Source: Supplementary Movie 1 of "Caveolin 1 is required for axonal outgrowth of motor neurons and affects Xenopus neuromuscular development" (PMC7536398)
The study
The authors block production of the membrane protein Caveolin-1 (the Cav1L form) in Xenopus laevis embryos with antisense Morpholinos, and test what this protein does in the development of the neuromuscular system.

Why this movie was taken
It belongs to the set that records how live tadpoles behave when their escape response is triggered by a touch stimulus. The set compares embryos given a control Morpholino with embryos given a translation-blocking or a splice-blocking Cav1L Morpholino, injected into one or both blastomeres at the two-cell stage. From the file order this is most likely the control Morpholino group, injected on one side, but the file carries no label, so the treatment is not certain. Several whole tadpoles are seen in one field against a dark background, in a single panel. No marker or colour code is described for this movie; the frames look like ordinary colour imaging. Exact stage, frame interval, playback speed and scale are not given.

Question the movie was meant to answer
How do these tadpoles move, if at all, when touched, and what do their body, tail and swimming path do?

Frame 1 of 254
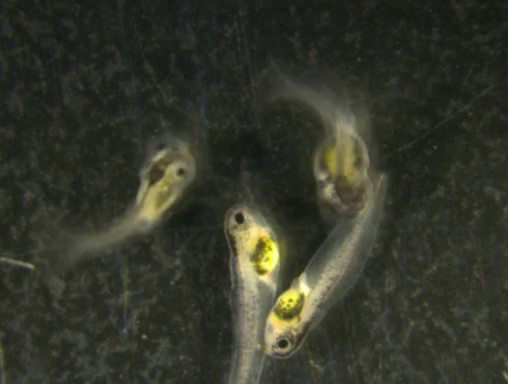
These Xenopus tadpoles carry a compact escape machine: a touch-sensitive skin, a hindbrain and spinal cord, and segmented muscle along both sides of the trunk and tail. In normal Xenopus tadpoles, trigeminal or Rohon-Beard sensory neurons detect touch and recruit spinal interneurons. Motor neurons then release acetylcholine onto the muscle, while inhibitory neurons crossing the midline silence the opposite side, so that bends alternate and travel tailward, pushing the body forward.

The experiment probes whether this chain still works after Morpholino injection. Cav1L loss could weaken sensing, motor axons, synapses or muscle, and a one-sided defect might bias the bends or curve the path. If this is the control group, effective swimming is expected.

Four tadpoles are visible, with pigmented eyes, melanophores and a gut still rich in yolk, so they are probably at or before the start of feeding. Two lie on their flanks with nearly straight trunks, in sharp profile, consistent with muscle at rest. The other two show the head and trunk more from above or below, and their tails curve and fade. They may be swimming or tilted out of focus; one frame cannot separate these, nor show whether a touch has already occurred.

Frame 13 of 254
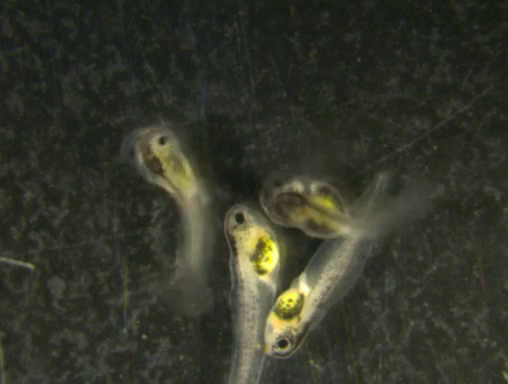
The two upright tadpoles are reorienting, most likely under their own tail power, while the two on their flanks stay at rest. The upright tadpole on its own swings its tail round and turns its head through tens of degrees with little forward travel. The other pivots roughly a quarter turn in the opposite sense, moving its head from beside one resting tadpole's tail to close by the other's head.

Their blurred tail ends could be beating faster than the frames resolve, or raised out of focus. Stronger contraction of one flank would turn the body this way, but no left-right alternation can be followed. Both turns appear to halt together midway only because an exposure is repeated there, so the motor output itself probably runs on without a pause. A shared water current is still possible, but it would have to turn two neighbours in opposite directions.

The resting pair does not react even as the neighbour comes close, although actual skin contact is uncertain. No probe is visible, so this is not yet a demonstrated touch response, and two opposite turns show no common directional bias.

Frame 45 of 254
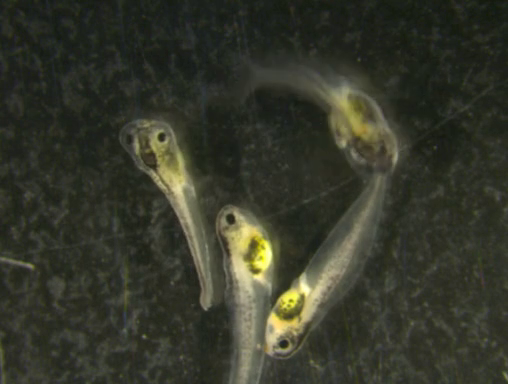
The moving tadpole near the resting pair now swims under its own power. It carries its whole body away from them and around a tight arc, and its heading keeps rotating in one direction through well over half a turn. Its tail stays curved toward the inside of the arc, as expected if the flank muscle there contracts more strongly or longer. That could be normal steering, body roll or a one-sided weakness. Individual beats remain unresolved.

The resting tadpole near its tail makes a sudden, brief movement of its own or is hit hard. From frame 22 to 25 its head smears out of recognition and its trunk blurs and shifts sideways, then it is sharp again in a slightly changed pose and drifts back. A single flexion or an aborted swim bout fits this whole-body jerk better than gentle jostling. The swimmer's tail is sweeping along its belly and the lone animal's tail is beating beside its head, so touch could have evoked it, although a mechanical push remains possible.

The other upright tadpole stops as that jerk ends: its tail goes from blurred to a sharp, nearly straight rod and its head barely travels, so its motor circuit has probably fallen silent. Because one stops while the other swims on, a shared current now looks unlikely as the main cause. The second resting animal stays quiet, and no probe is visible.

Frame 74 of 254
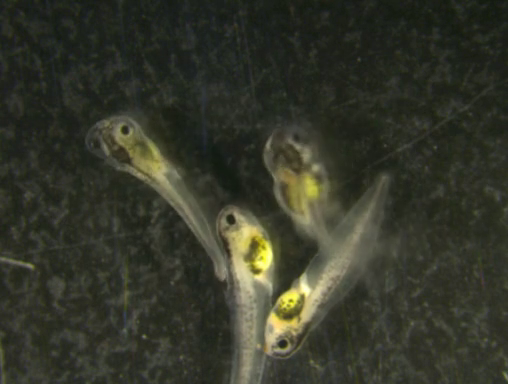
The swimmer's spinal motor circuit keeps driving it around the same tight circle. Its heading turns through roughly another half turn or more in the same direction, and its blurred tail stays curved toward the inside, so it mostly circles instead of escaping. Persistent bias makes a chance steering bend less likely. Unequal drive or muscle force between the flanks would explain it, but so would body tilt, and it is not clear which anatomical side is inside.

The lone tadpole was pausing, not finished. It drifts slowly at first, perhaps in water stirred by its neighbour or carried by skin cilia, then makes one brief bout: its tail sweeps into a blur, its body shifts and turns slightly the opposite way to the swimmer, and its tail is sharp again by the end. Its locomotor network can therefore start and stop a bout.

The resting pair stays still although one tail is overlapped by the swimmer and the other animal's head is brushed or nearly brushed by the lone tadpole's tail. Contact remains unproven, so failed sensing cannot be inferred.

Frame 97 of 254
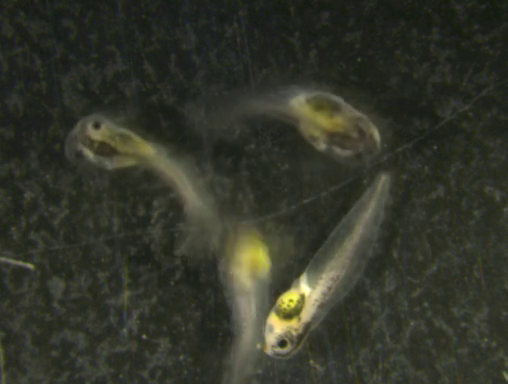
The tadpole lying head-to-tail with the lone animal activates its motor system, this time more vigorously than in its brief jerk near frame 22: in the last frame its head smears out of recognition and its trunk blurs, although the yolky belly has barely moved. This is probably the first flank bending of a swim or struggle. A roll or a shove remains possible.

The order suggests a sensory trigger. The swimmer's tail sweeps across this animal's head without moving or rousing it; the lone tadpole then starts a sustained bout, beating its tail right beside that head, and the resting animal erupts shortly afterwards. Its earlier jerk also came while that tail was beating there. In hatchling Xenopus, trigeminal touch afferents excite hindbrain neurons until they reach firing threshold and swimming starts (PMC6292811). Water movement is an alternative cue, since the head lateral line can also start swimming at this age (PMC8794055). Contact is unproven and spontaneous onset is possible.

The swimmer turns through over a third of a circle in its usual direction, tail again curved inward. The lone tadpole turns the opposite way with little travel. The fourth stays quiet.

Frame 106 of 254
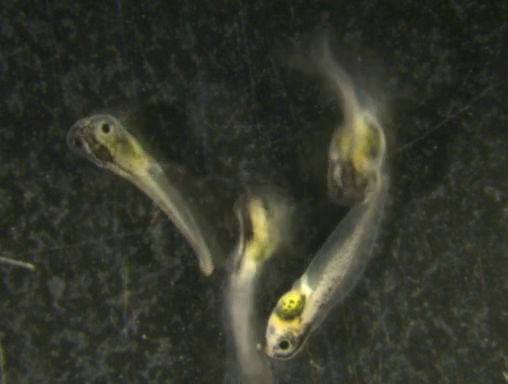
The awakened tadpole keeps its motor system active: its head and belly reappear in shifting, doubled outlines over several successive frames, then its trunk turns about its long axis so the yolky gut changes from a broad flank view to a narrow strip. Repeated trunk bending with rolling fits this better than a single passive shove. It hardly travels, so this could be struggling or an early, poorly propulsive swim, and left-right alternation is still not resolved.

The lone tadpole falls silent again: its tail sharpens into a nearly straight rod while its neighbour keeps moving, so that movement no longer depends on the lone animal's beating tail. The brief stimulus probably left the neighbour's hindbrain and spinal circuit running by itself, though touch remains unproven.

The swimmer turns roughly another sixth of a circle in its usual direction, bringing its head over the fourth tadpole's tail tip. That animal does not swim off, but overlap is not proof of contact.

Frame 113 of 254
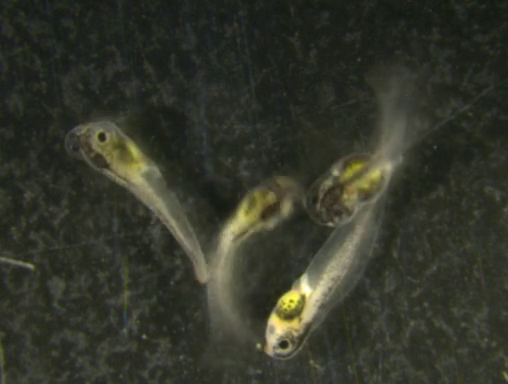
The awakened tadpole settles from its first thrashing into a sustained turning bout. Its trunk rolls on from the narrow flank view until yolky gut shows on both sides of the midline. Its head then swings steadily through roughly an eighth of a circle or more, with its blurred tail curved toward the inside. This favours poorly propulsive swimming over struggling: the head turns one way instead of lashing side to side, though individual beats remain unresolved. Its spinal circuit is probably alternating rapidly, with stronger net bending on one flank.

The swimmer pivots by a similar amount in its usual direction. Both animals now circle in the same rotational sense, inner-curved tails and all, but this shows a shared anatomical bias only if both present the same dorsal or ventral surface, which is uncertain.

The lone tadpole's tail stays sharp while its body shifts slightly as its neighbour's tail swings alongside, probably passive drift. The fourth tadpole remains still.

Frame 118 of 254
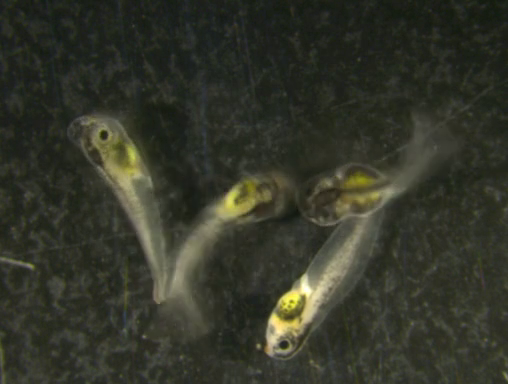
The awakened tadpole's motor circuit is still running, and the tail now gives the best evidence so far that both flanks are working. Its faint, fanned end lies toward the inside of the turn at first, swings across to the other side as the trunk almost straightens, then appears mainly on the inner side again. This fits alternating flank contraction, probably driven by spinal networks that silence each other across the midline, although sparse frames and body roll could distort the rhythm. The head still turns the same way by about another 20–30 degrees, with little forward travel, so the beat steers more than it propels.

The lone tadpole swings its tail in step with the neighbour's tail lying against or over it, blurring and then sharpening again. Pushing explains this better than a new bout. If the tails do touch, that contact did not trigger swimming.

The swimmer keeps pivoting in its usual direction, its tail blurred. The fourth tadpole stays still.

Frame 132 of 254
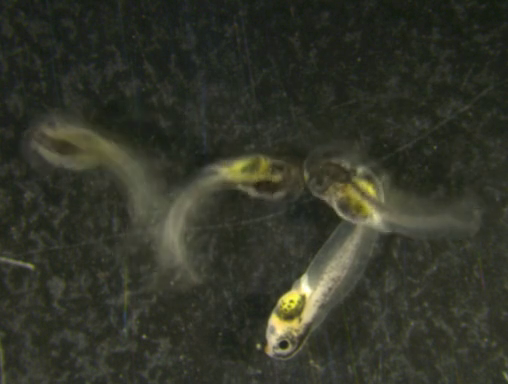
The awakened tadpole's rhythm first pauses and then restarts. At frames 119–121 its tail becomes a sharp, straight rod, as muscle does at rest in its neighbours, then blurs and hooks inward again as the head turns on; over the interval it turns roughly 25 degrees. The straight tail shows that its hook is made by active flank contraction and is not a fixed bend of the axis.

The lone tadpole's swimming circuit switches on again, after a long quiet spell, within two or three frames. Its whole body blurs and rolls off its flank, so the eye profile gives way to a long view of the dark dorsal midline. Its head moves forward only a fraction of a body length while turning in its usual direction, opposite to the other two, with the tail again curved inward. Just beforehand, the restarted tail of its neighbour swings back against or across the lone tail. If they touched, Rohon-Beard endings in tail skin could have started this bout; a spontaneous start remains possible.

The swimmer turns about 40 degrees and keeps its circuit running as its head nearly meets the awakened animal's. The fourth, still overlapped by the swimmer, stays motionless.

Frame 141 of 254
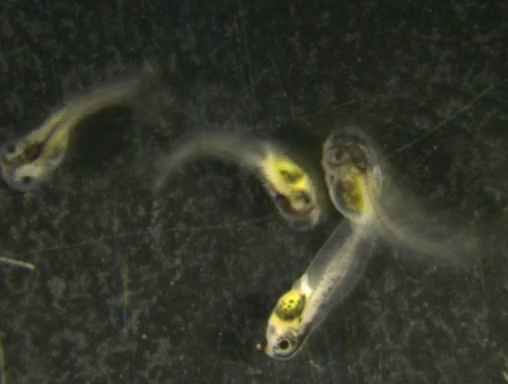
The lone tadpole's new bout is a sustained swimming turn. Its head turns about another 60 degrees in its usual direction and advances roughly a quarter of a body length. The trunk settles with both eyes visible on either side of the dark dorsal midline, so it has clearly rolled off its flank to show its back. In hatchling Xenopus, a tadpole that starts swimming from its side can reach this posture in a few beats because the dense belly acts as ballast (PMC8699619). Its tail first curves inward, then trails nearly straight with a blurred tip, as expected if the spinal network is still driving both flanks.

The awakened tadpole's tail almost straightens and then bends inward again as it turns about 45 degrees. The swimmer turns roughly 35 degrees, still over the motionless fourth tadpole. Their near head-on encounter stops neither one. In hatchling Xenopus, head pressure can halt swimming through inhibitory hindbrain neurons (PMC8699619), but pressure is unproven here.

All three jump ahead together midway, so uneven frame timing probably prevents reading speed. The swimmer also shows a dark line running from its brain over the gut, which looks like a back view. If so, the opposite turns are also opposite anatomically and do not share one bias.

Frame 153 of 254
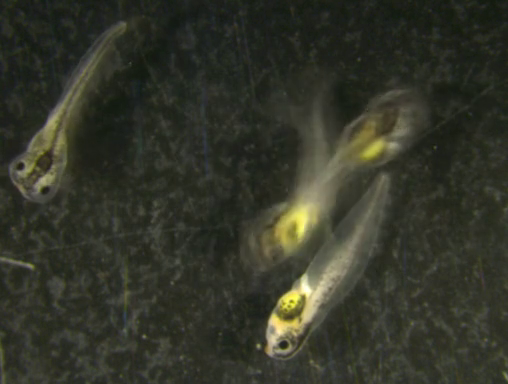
The lone tadpole ends its swimming bout: its head turns about another 25 degrees in the usual direction, then its tail abruptly becomes a sharp, straight rod, and only slight drift follows. Its spinal network has probably stopped driving both flanks; no head contact is visible as a cause. It now rests with both eyes showing instead of on its flank.

The other two keep swimming, passing flank to flank with tails crossing. The awakened tadpole turns roughly 80–95 degrees; its tail straightens, then blurs and fans again. The swimmer turns about 60 degrees and advances nearly half a body length as its tail swings from the inner side to behind it, so straighter beating gives more thrust.

The lone animal shows its back, and the awakened one an oblique view with one eye, the yolky flank and the pigmented brain on the inner side of its turn. The brain would be hidden in a belly view, so this is probably a back-and-flank view. In an unmirrored image the lone animal then turns to its left and the circling animals probably to their right, so a single shared weak side is unlikely, though roll could contribute.

The fourth, now uncovered, is neither jostled nor roused. The swimmer may have passed above without touching it.

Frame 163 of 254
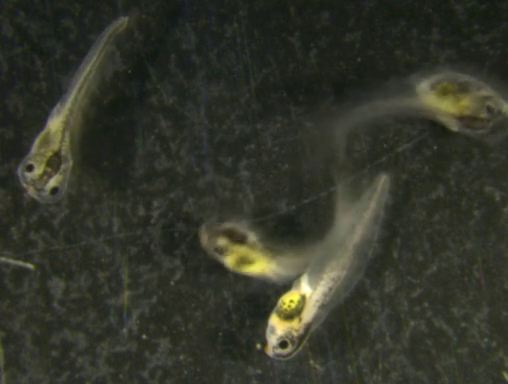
The two circling tadpoles' swimming circuits stay on after they pass each other, so neither depends on its neighbour to keep beating. One turns through about 70 degrees beside the fourth animal. The other turns roughly 60 degrees and advances about a third of a body length, so it gets clear of its neighbour but still follows an arc.

Their tails first merge into a streaked fan, as fast alternating flank contraction would produce, then separate into two hooks, each curved toward the inside of its own turn. Both networks therefore probably keep a rhythm with a net bias to one flank. In hatchling Xenopus, excitatory hindbrain and spinal interneurons can sustain such a rhythm long after a brief touch. Some frames appear to be repeats, so beat rate cannot be read.

The lone tadpole's tail stays sharp while its head shifts slightly, which fits passive drift. The fourth stays still even as a beating tail again crosses its flank, perhaps above it, so failed sensing remains unproven.

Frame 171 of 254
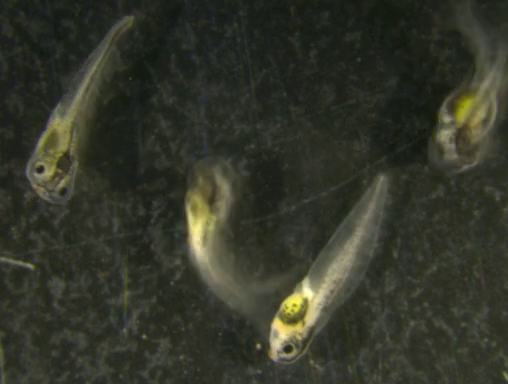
The two active tadpoles keep their swim rhythm running, but it still turns them more than it drives them forward. The one beside the fourth animal rotates about 70 degrees in its usual direction and advances roughly a quarter of a body length. At the end its tail leaves two faint outlines, one trailing and one hooked inward. This fits rapid bending followed by return, with excursions weighted to the inner flank, although blended frames could also double the tail.

The other animal, now clear of neighbours, turns nearly 90 degrees with little travel, so obstruction does not explain its circling. Its tail swings from a strong inward hook to trail behind, while its trunk rolls from an oblique view to a fuller view of the gut. Poor roll control may therefore add to any left-right imbalance in drive or muscle force.

The fourth tadpole is abruptly moved by about 3% of its body length, within one or two exposures at frames 166–167, as the neighbour's tail sweeps past its belly, and it stays there with no bend and no swim bout. The beat clearly reached it, through skin contact or pushed water, so this is the strongest mechanical stimulus it has been seen to ignore. It could be below threshold, insensitive or unable to move. The lone tadpole drifts and tilts slightly with its tail still sharp, probably in stirred water.

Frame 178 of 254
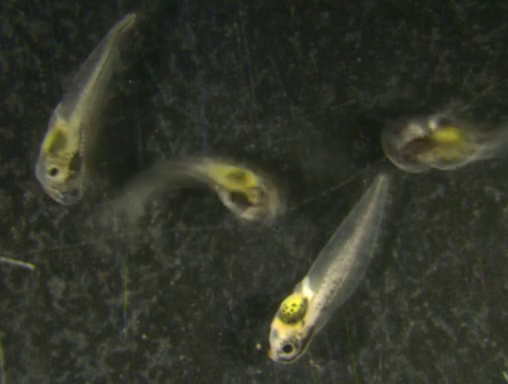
The two active tadpoles' swim circuits keep running, and the one near the fourth animal gives its clearest view yet of how bending becomes rotation. It first folds head and tail toward the inner side into a deep C, then its tail unrolls into a blurred, trailing fan and reappears as two outlines, as its head turns about 115–130 degrees with only modest advance. A strong inner-flank bend with a weaker return would explain this, though individual beats are still unresolved. The other turns about 75 degrees the same way.

In both, the yolky gut lies partly beside the midline, so these are oblique views. The body is rolled toward its flank, and part of the bend seen from above could come from that tilt.

The lone tadpole slowly rolls back toward its flank, losing one eye from view and exposing more gut, while its tail stays sharp. This is probably passive settling without swimming thrust to hold posture; resting tadpoles of this age normally lie on their side (PMC8794055). The fourth remains still now that its neighbour has left.

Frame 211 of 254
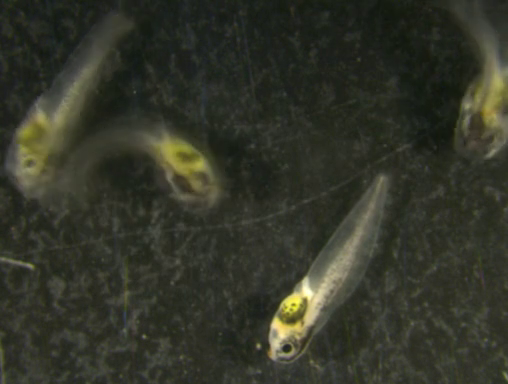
The two active tadpoles' swim circuits keep up their rotation without a break. The one between the lone and fourth animals turns through slightly more than 360 degrees in its usual direction, completing its second circuit since it was roused, yet ends only about a third of a body length from where this turn began. Its tail hooks inward, straightens behind it midway, then hooks inward again, so the rhythm persists while bends toward the outer side remain weak or brief. The other turns about 270 degrees the same way, reaching the field edge; it has now come round about four times since the movie began. Persistent flank bias or body tilt still explains this better than exploratory steering.

The lone tadpole drifts little until the neighbour's tail sweeps past its head. Its body then blurs briefly and starts to shift away. A push or pulled water could do this, and so could the start of a response to touch; one blurred exposure cannot separate them. Earlier, the neighbour's trunk lay close beside it without this effect.

The fourth stays motionless even as a tail crosses its tail tip, but contact is unproven.

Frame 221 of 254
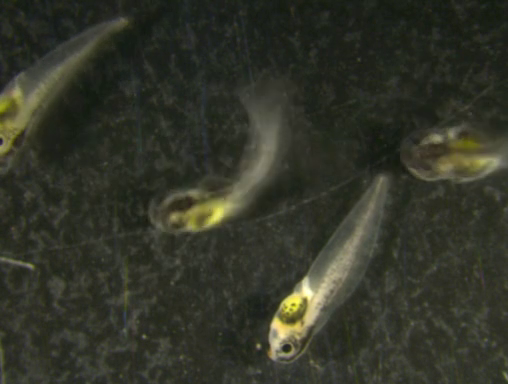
The lone tadpole moves without swimming. Its blur is gone almost at once, its tail becomes sharp and gently curved, and over a few frames its body swings round by roughly 25 degrees before it drifts slowly toward the field edge on its flank. It turns against its own usual direction and never shows a beating tail, so a push from its neighbour's tail or stirred water fits best. A single brief flexion is still possible; known Xenopus circuits need enough sensory drive to reach swimming threshold (PMC6292811).

The two active tadpoles' motor circuits keep running. The central one turns about 135 degrees while advancing about a third of a body length. Its tail unrolls from a deep inward hook, doubles into two outlines, then still curves inward, consistent with incomplete outer-flank strokes. The other turns about 90 degrees in the same direction, bringing its head near the fourth animal's tail tip. The fourth stays still, but no contact is visible.

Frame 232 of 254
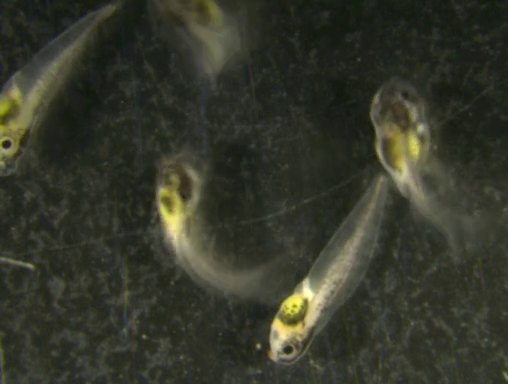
The two circling tadpoles' swim circuits still hold their rotational bias, each turning roughly 90 degrees in its usual direction while the head advances only about a quarter to a third of a body length. The central animal's blurred tail stays hooked inward throughout, as expected if its spinal rhythm recruits or shortens the inner flank muscle more strongly. The other's trunk rolls from an oblique view until gut lies on both sides of the midline, yet it keeps turning. A fixed body tilt is therefore a weaker explanation for its circling. Its dark midline, continuous with the brain, lies over the gut, so this is probably a back view; in an unmirrored image it turns right, but its injected side is unknown.

A fifth tadpole enters tail first with its tail blurred. It may be swimming, but blur and one brief appearance cannot exclude drift.

The lone animal's sharp tail and slow pivot back into view fit passive drift. The fourth stays still as one neighbour's tail nears its flank and the other's body nears its tail tip, again without proven contact.

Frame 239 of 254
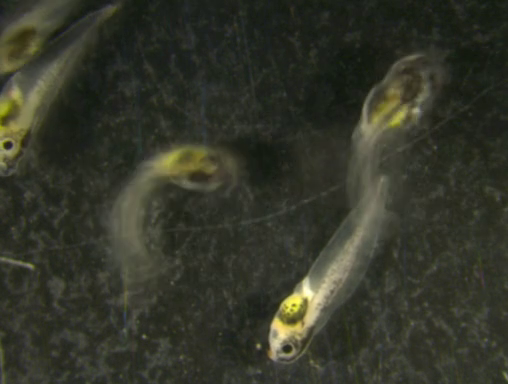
The fifth tadpole proves to be an active swimmer, which resolves my earlier doubt about drift. It carries its body nearly a full body length past the lone animal in a few frames, while its tail swings from the side to trail behind. Its heading turns through probably more than 90 degrees, opposite to the two circling animals, although its head stays out of view. A curved path can therefore accompany useful thrust, probably because its bends pass tailward more effectively.

The circling pair remain biased. The central one turns about 90 degrees, its tail opening from a deep inward hook into a looser curve and then leaving doubled outlines, still bent inward. This fits strong inner-flank bends with incomplete return strokes. The other turns about 35 degrees with modest advance.

The lone animal stays quiet as the fifth passes its flank and tail, and the fourth as a beating tail overlaps its tail tip. Without proven contact, neither is a failed touch test.

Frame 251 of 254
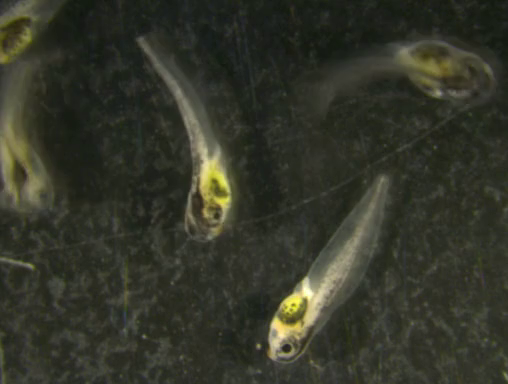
The central tadpole's swim circuit finally switches off after its long spell of circling. Its head first turns about another 100 degrees in the usual direction while the tail unrolls from its inward hook and fans out. The tail then becomes a sharp rod within two frames, with no contact visible as a cause. Only a slight curve remains, so the deep hook was mostly active flank contraction and not a fixed bend of the body axis.

Almost simultaneously, the lone animal's network probably starts a bout: its body blurs, its head shifts forward, and it rolls off its flank until yolk shows on both sides of the midline. The fifth tadpole, now barely moving, lies alongside, so skin contact is a possible trigger, but a spontaneous start is equally open.

The other circler turns about 70 degrees, its tail still curved inward. The fourth stays motionless. No probe has appeared in the frames examined, so touch sensitivity remains untested here.

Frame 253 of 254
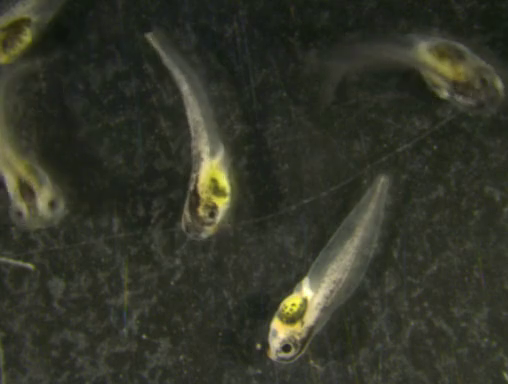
The lone tadpole's rise off its flank now looks like a real swimming bout. Its trunk completes the roll so that both eyes flank the midline, its head edges forward, and it turns about 15–20 degrees in its usual direction with its blurred tail again curved inward. Its spinal network is probably driving both flanks with the same net bias as before. The fifth animal barely moves, so a shove from it is unlikely, although light skin contact could still have been the trigger.

The central tadpole stays silent: its tail remains sharp while its body pivots only about 5 degrees, probably by passive drift. The other circler keeps beating, turning roughly 15 degrees with its tail still hooked inward, so one animal's stopping does not stop its neighbour.

The fourth remains still. These tadpoles can thus start, sustain and end swimming, but often on tight curves. Without a visible probe or known injected side, neither touch sensitivity nor any Morpholino effect can be judged here.

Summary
Xenopus tadpoles swim when spinal networks, started by sensory input or spontaneously, drive the two flank muscles alternately. Here those networks start, sustain and stop swimming, but the bends often turn the body more than they propel it. One tadpole circles from the first frames to the end, coming round about four times by frame 207. A second, resting on its flank at first, jerks briefly at 22–25 and erupts at 97, each time while a neighbour's tail beats beside its head. It rolls and thrashes (106), then turns from 113; tail positions on both sides at 118 suggest alternating flank contraction. It pauses with a straight tail at 119–121, restarts, circles, and falls silent at about 248–250 with its tail nearly straight, so the hook was mostly active contraction. The lone tadpole swims in separate bouts (up to 25, about 65–73, 89–97, 130–146 and from about 250). A fifth crosses on a curved but more propulsive path (232–239). The fourth never visibly swims.

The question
The movie answers the question partly. It shows how these tadpoles move, but not how they respond to a probe: none appears, whereas two other movies of this paper show a probe reaching still animals. Active animals hook and fan the tail, pivot or circle tightly, and gain little distance (113–178, 211, 253). The fifth travels further (239). The best candidates for stimulus-evoked movement are the jerk at 22–25 and the awakening at 97; contact is unproven, and moving water sensed by the lateral line could also start swimming (PMC8794055). The fourth is pushed slightly at 166–167 as a tail sweeps by and does not react. The treatment is uncertain. In supplementary file 1 two tadpoles cross the field with straight bodies and little change of heading, while in file 3 bent animals circle, so this movie does not look like the straightest-swimming group. No Morpholino effect can be assigned without labels.

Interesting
1. Turning direction persists within individuals, even across the lone animal's separate bouts. The lone animal shows its back and, if the image is unmirrored, turns left; the two circling animals show pigmented brain and back or flank and probably turn right, so one shared weak side is unlikely. Unequal drive or muscle force, different injected sides, or body tilt could explain this. Midbrain lesions also make hatchlings circle near their starting point and deflect the resting tail (PMC9810627), so a muscle or nerve defect is not the only possible cause. I am fairly sure of the persistence, less sure of the anatomical sides, and not sure of the cause. High-speed filming from above and the side, paired left-right motor nerve recordings and a lineage tracer for the injected side would test it.

2. Activity and posture are linked: the lone animal rolls off its flank as bouts begin (132, 251) and later settles back when silent (178). In hatchlings, a dense belly acts as ballast that rights the body within a few swimming beats (PMC8699619), so reflexes need not be involved. The circling central animal stays partly on its flank while beating, so its righting may be incomplete. Filming from the side, before and after otic vesicle removal, would separate ballast from vestibular control.

3. The fourth stays still while neighbours swim close by and even when it is displaced. It may be resting, insensitive, paralysed or dead; I cannot tell. Checking its heartbeat, then applying calibrated touch and direct muscle stimulation, would separate these.

